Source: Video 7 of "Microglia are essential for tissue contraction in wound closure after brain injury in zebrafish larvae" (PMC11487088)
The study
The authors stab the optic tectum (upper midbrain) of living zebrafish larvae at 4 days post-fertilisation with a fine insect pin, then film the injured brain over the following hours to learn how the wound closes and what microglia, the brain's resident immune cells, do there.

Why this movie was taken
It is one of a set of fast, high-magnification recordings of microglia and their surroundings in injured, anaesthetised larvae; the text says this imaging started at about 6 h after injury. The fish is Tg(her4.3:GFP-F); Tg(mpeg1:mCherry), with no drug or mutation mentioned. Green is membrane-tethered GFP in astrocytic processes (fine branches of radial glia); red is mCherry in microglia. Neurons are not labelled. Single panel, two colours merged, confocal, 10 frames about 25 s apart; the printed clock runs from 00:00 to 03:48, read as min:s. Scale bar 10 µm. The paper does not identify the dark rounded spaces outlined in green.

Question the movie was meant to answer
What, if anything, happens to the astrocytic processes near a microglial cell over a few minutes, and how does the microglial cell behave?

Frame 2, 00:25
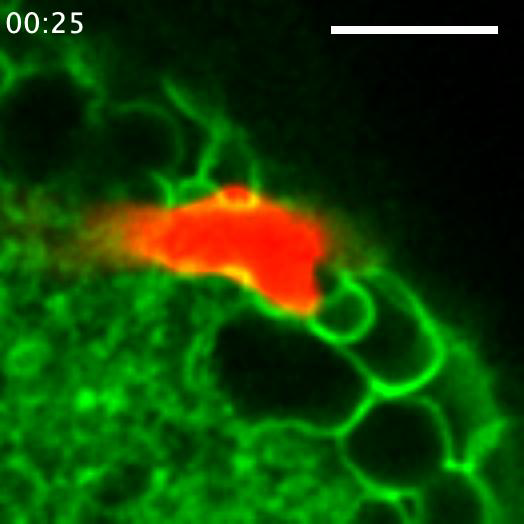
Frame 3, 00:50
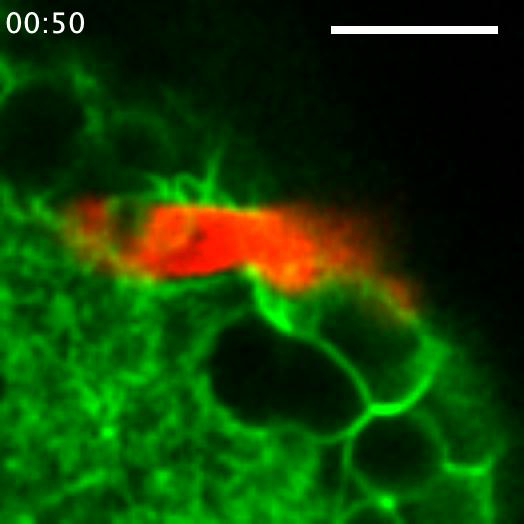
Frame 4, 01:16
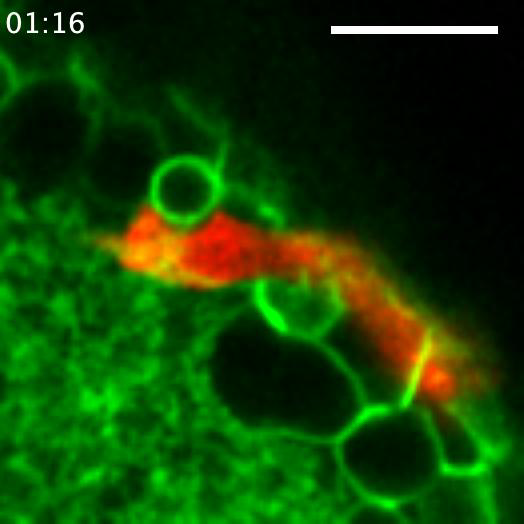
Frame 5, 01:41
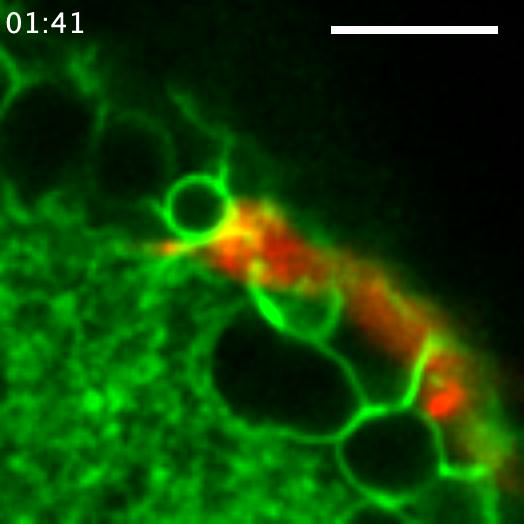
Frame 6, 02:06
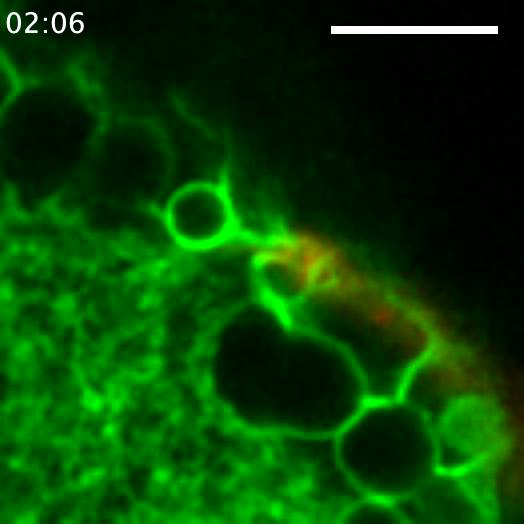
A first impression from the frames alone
A smooth closed astrocytic ring about 4 µm across appears within one interval, seated in a hollow of the microglial cell. Seen: frame 3 shows small loops outside the cell and a rounded GFP-outlined body overlapping its rear; frame 4 shows a sharp ring in a matching hollow between two microglial shoulders; by frame 5 the ring is left at the trailing edge. Inference: a loop may have rounded up, a glial bleb may have swollen, or a rounded body may have been partly enclosed and then let go (failed engulfment or release). It could also be an existing sphere that came into the focal plane.

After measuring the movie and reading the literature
Membrane-outlined ball slips out from beside a microglial cell
In one recording, a ball about 3.6 µm across, outlined by astrocyte membrane, looks newly formed beside a microglial cell in an injured fish brain, but a fainter and slightly smaller ring already overlaps the cell 25 seconds earlier, so it more likely moved into view than formed.

What the movie cannot settle comes first. There is no depth stack, death marker or phagosome marker, so whether this body was enclosed, passed over or newly made is untested. Everything below rests on one ring beside one cell in one movie.

The first reader saw a smooth astrocytic ring appear between 00:50 and 01:16 in a hollow of a microglial cell. The ring is real. In frame 4 it is a complete bright circle 3.6 µm across with no red in it, and it lasts to the end at nearly constant size. Red lies along about a third of its circumference in frames 4 and 5, and none touches it in frame 6.

The word 'appears' does not hold up well. With green stretched, frame 3 already shows a fainter circle of 3.0-3.1 µm overlapping the left part of the cell. Its outline is a ridge along 92% of its circumference; the best chance circle in neuropil reaches 83%. The small loops the reader described are separate and coexist with it. A sphere cut about 1 µm from its equator would look smaller, dimmer and filled, as this one does.

The simplest account is therefore that a body already outlined by glial membrane lay against, under or partly in the cell and came into the plane as the cell slid past. Three measurements go against it: the two circles are 2.1 µm apart, the diameter rises by a fifth, and no such circle is found in frames 1 and 2, although saturated red could hide one there. Swelling or rounding within 25 s is therefore not excluded. Red inside the frame-3 circle falls only from about 250 to 206, so overlap in depth is at least as likely as enclosure. Aborted engulfment remains possible but is not shown.

None of 5 other movies repeats the event. Video 5 shows a stable outlined sphere with red on its rim. A second ring-like body in frame 2 of Video 7 is barely above chance in the fit.

The paper prints this sequence in Fig 5C as 'knitting', with its arrowhead at the junction beside the ring, and does not discuss the ring in the passages read. Aborted phagocytic cups in zebrafish microglia are described in PMC9674339, and wrapping of dying cells by radial glia with transfer to microglia in PMC10820749. What is left is a modest lead: a glia-outlined body sits at the node of the published 'knitting' example. A z-stack with a death marker would decide what it is.

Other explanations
1. Passive indentation: the cell squeezes past a pre-existing sphere (about 45%, one form of the best explanation). For: near-constant size afterwards, ring tied to persisting glial strands, V5 stable sphere with red on its rim. Against: does not by itself explain the 2.1 µm shift.
2. Aborted engulfment or release of a glia-outlined body (about 25%, the other form). For: overlap in frame 3, hollow in frame 4, separation by frame 6. Against: red inside the frame-3 circle is only dimmed (206 v 250), as a body above or below the cell would also give; the hollow covers only 35% of the perimeter; depth, phagosome and death markers are all missing.
3. A loop rounds up or a bleb swells within 25 s (about 27%). For: the loops of frame 3 are gone in frame 4 and the ring stands at their site; the circle is 20% wider in frame 4 than in frame 3; none is found in frames 1-2. Against: loops and the larger circle coexist in frame 3; no clear growth after frame 4.
4. Noise, compression or display artefact (under 3%). Against: seven consecutive frames and the printed figure. Fig 5 images were deconvolved, which could exaggerate rim sharpness.

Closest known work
Nearest opened: PMC9674339 (passages). Zebrafish microglia form phagocytic cups on apoptotic neurons; about 40% of attempts are aborted, some cups releasing the target; filmed every 30 s. Same: cup, release, time scale. Different: neuronal target with a death marker, uninjured brain, no glial outline.
PMC10820749 (passages): Müller glia wrap dying cells (4-7 µm bodies) in cup-like membrane and often hand them to microglia. Same: a radial-glia-outlined body in contact with microglia. Different: developing retina, transfer to microglia rather than parting.
PMC4553390 (abstract only): microglial engulfment of injured zebrafish spinal neurons.
PMC11487088 (source, opened): same movie, ring not discussed in the passages read.
Left as new: only that, in one movie, a glia-outlined body parts from a microglial cell at the node of the published knitting example.

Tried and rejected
First circle search missed the front ring of frame 2 because of its limits; repeated with a dedicated window. The first script failed on an import. That a small loop simply enlarged into the ring was weakened, not excluded, by finding loops and a larger circle together in frame 3. Whole-field focus change from frame 3 to 4 was tested by registered correlations: about 0.90 neuropil, 0.89-0.90 lower bodies, 0.84-0.88 upper left, so it is not large. The neuropil control in a check was caught by the dark image border and replaced in a check. The circle search also picks arcs of loops (frame 2 cell region, 78%, contrast 0.33), so a fit alone does not prove a sphere. Literature searches gave no paper on such rings in the injured tectum, but cover titles and abstracts only.

